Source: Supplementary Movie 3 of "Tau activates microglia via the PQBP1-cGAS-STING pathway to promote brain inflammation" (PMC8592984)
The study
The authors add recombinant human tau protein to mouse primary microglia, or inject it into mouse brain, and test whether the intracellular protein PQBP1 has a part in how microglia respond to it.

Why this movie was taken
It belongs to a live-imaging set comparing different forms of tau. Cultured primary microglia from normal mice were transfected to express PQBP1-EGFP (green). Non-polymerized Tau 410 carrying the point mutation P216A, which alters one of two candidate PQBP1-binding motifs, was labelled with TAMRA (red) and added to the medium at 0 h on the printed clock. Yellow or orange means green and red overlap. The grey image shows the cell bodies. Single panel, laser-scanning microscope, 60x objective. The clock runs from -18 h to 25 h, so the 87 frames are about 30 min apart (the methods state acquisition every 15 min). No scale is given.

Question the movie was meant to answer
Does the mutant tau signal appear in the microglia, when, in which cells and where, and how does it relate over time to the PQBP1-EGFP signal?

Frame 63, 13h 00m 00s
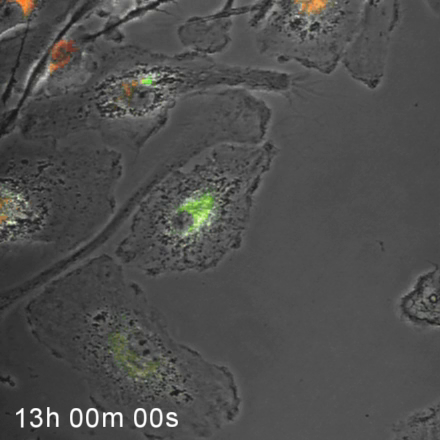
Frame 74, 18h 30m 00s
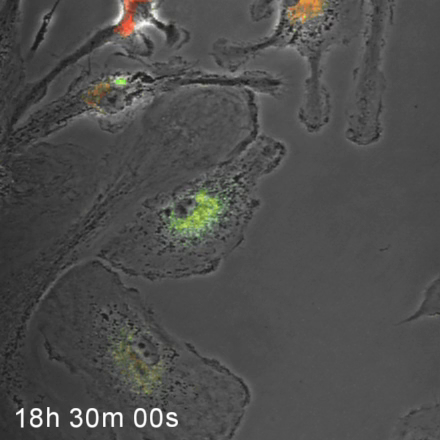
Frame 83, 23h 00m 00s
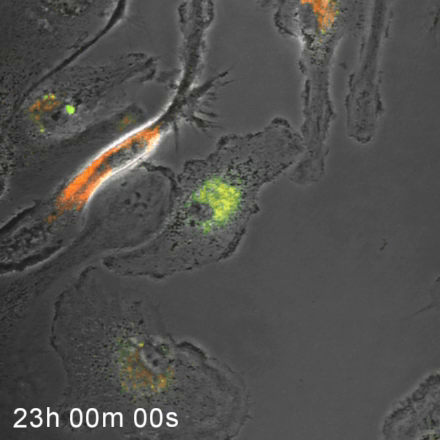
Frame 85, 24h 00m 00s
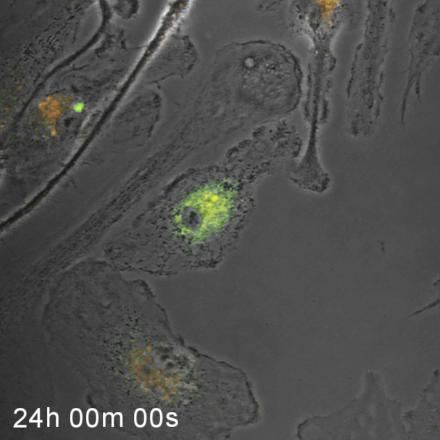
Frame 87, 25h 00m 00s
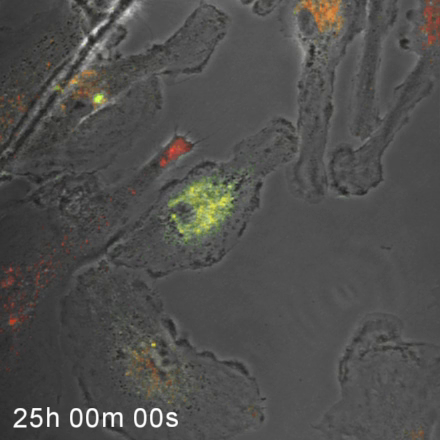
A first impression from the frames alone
Tau reservoir far from the nucleus appears when the arm tip is ruffled or contracted and is hard to see when it is spread. A mixed TAMRA/EGFP patch sits in the centre of a small ruffled tip at 15 h and is faint in the broad tip at 16 h. Dense TAMRA with no visible EGFP fills the contracted tip at 21 h and 25 h. The intervening broad lamellae at 18h 30m, 20 h and 24 h show little. The similar narrow rod at 13h 30m shows none, so packing alone does not explain it and distal content seems to rise with time. Tips may ingest tau locally by macropinocytosis and hold it there, rather than only receiving it by outward transport from the perinuclear store.

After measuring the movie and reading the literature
Tau shows in some contracted microglial arms
Patches of labelled tau that come and go at the ends of microglial arms belong to at least two different cells, and are probably tau that becomes visible when an arm bunches up and falls below the movie's display cut-off when it flattens, though some contracted arms show none.

Cultured microglia push out broad thin arms and pull them back into narrow rods. The first reader saw labelled mutant tau appear at an arm tip when it ruffled or contracted and fade when it spread, and suggested that tips swallow tau locally and hold it.

The test that would settle this, total raw tau per arm in both shapes, cannot be run: the movie is a clipped overlay. The spread arm has no pixel above 20 in 0 of 11 measured frames that would count as red, and is exactly colourless, like empty medium, at frames 73-77 and 84-85. Contraction is not sufficient either: 5 of 11 contracted frames of the lower arm show red, in 3 of 4 episodes; the rod at 13h30-16h30 shows none.

The story of one growing reservoir does not hold. The 15-16 h patch is in a broad upper arm of a cell carrying both tau and PQBP1-EGFP; the red-only tips at 21 and 25 h are in a second arm present beside it. Green-to-red ratios of 0.8-1.1 against 0.14-0.18 separate them. This meets the reader's own refutation condition. What looks like the same lower arm was already red-tipped at 8h30, so content does not simply rise.

I think thickness plus display cut-off is the main cause, about 65%. Spreading the tip signal over a lamella leaves about 3-8 grey levels, easily hidden. Figure 2c shows a faint red tint along the spread arm at 24 h, where the movie shows none; this is one small panel judged by eye. In one cell of Movie 1, with wild-type tau, 5 of 5 chosen retracted arms are redder than its lamellae, and before tau EGFP shows in 2 of 2 contracted and 0 of 2 spread examples. So the pattern need not involve the mutation.

Two measurements go against this. The red-free rods have phase halos as bright as or brighter than the red tips at 24h30-25h. And in Movie 1, less clipped, the median of only 1 of 4 lamellae rises above all medium patches. Real movement of vesicles into and out of the tip therefore remains a serious rival; red puncta along the shaft at the end fit it, but 30-minute frames give no direction. Local macropinocytosis is untested.

The paper does not discuss arm tips in the passages read. The nearest opened work describes loss of fluorescence at thin edges. The practical message is modest: absence of red in spread arms of this movie is not proof of absence of tau.

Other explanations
1. Tau vesicles really move into and out of the tip along the arm, from the cell body or back to it. For: red puncta along the shaft at f86-87 (16, then 61 objects); the red-free rod; Movie 1 lamellae mostly at medium level. Against: cell body off screen and moving; 30 min gaps give no direction. About 20%.
2. Local macropinocytosis at the tip with storage there (first reader). For: ruffled tip at f67, textured lamellae at f68 and f85. Against: the patches are in different cells; red already at 8h30; no vesicle is seen forming at a tip. Untested: no fluid-phase marker or inhibitor. About 8%.
3. Whole-field focus loss or drift. Perinuclear signals stay visible in the same frames. Local height change counts under the best explanation. About 4%.
4. Mistaken identity across 30 min gaps even within the lower arm (different cells using the same path). Cannot be excluded at f54 against f64 or at f80-84, when another cell covers the arm; it would explain the red-free rod. About 3% as the main cause.
Cell mixing between upper arm (f66-70) and lower arm (f79-87) is seen, not a rival.
White halo leaking into red: edges and dark rods give no red; below 1%.

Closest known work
Nearest: PMC8418531 (opened passages): fluorescence falls at thin cell edges, and low signal with background subtraction makes false edge patterns. Same optical cause; differs in being about ratio biosensors, not tau or microglia. PMC8592984 (source, opened passages): same cells; diffuse tau, no arm tips. PMC5896171 (opened passages): monomeric tau enters human neurons by a dynamin-dependent phase and a slower actin-dependent macropinocytosis phase; different cell, no tip storage. PMC13053939 (opened passages): iPSC microglia take up monomeric tau mainly by LRP1; no distal reservoir in the passages read. PMC7463864 and PMC8355319 (not opened, abstract openings): ruffles and macropinosomes in general. Left as new: only the caution that this movie hides dim tau, and an unexplained red-free contracted episode.

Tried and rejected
First rod ROI at f64-65 missed part of the rod; redrawn, still 0 red pixels. Integrating tip red in spread against contracted phases, the first reader's test, fails because the spread state is clipped. Movie 1 was used as a less clipped check for hidden tau in lamellae: median above all medium patches in only 1 of 4, which goes against my reading or is too weak to tell. Lower-left puncta at f75-76 and f83-84 could not be assigned because other cells cross. A check gave no output, so the figure comparison is by eye.

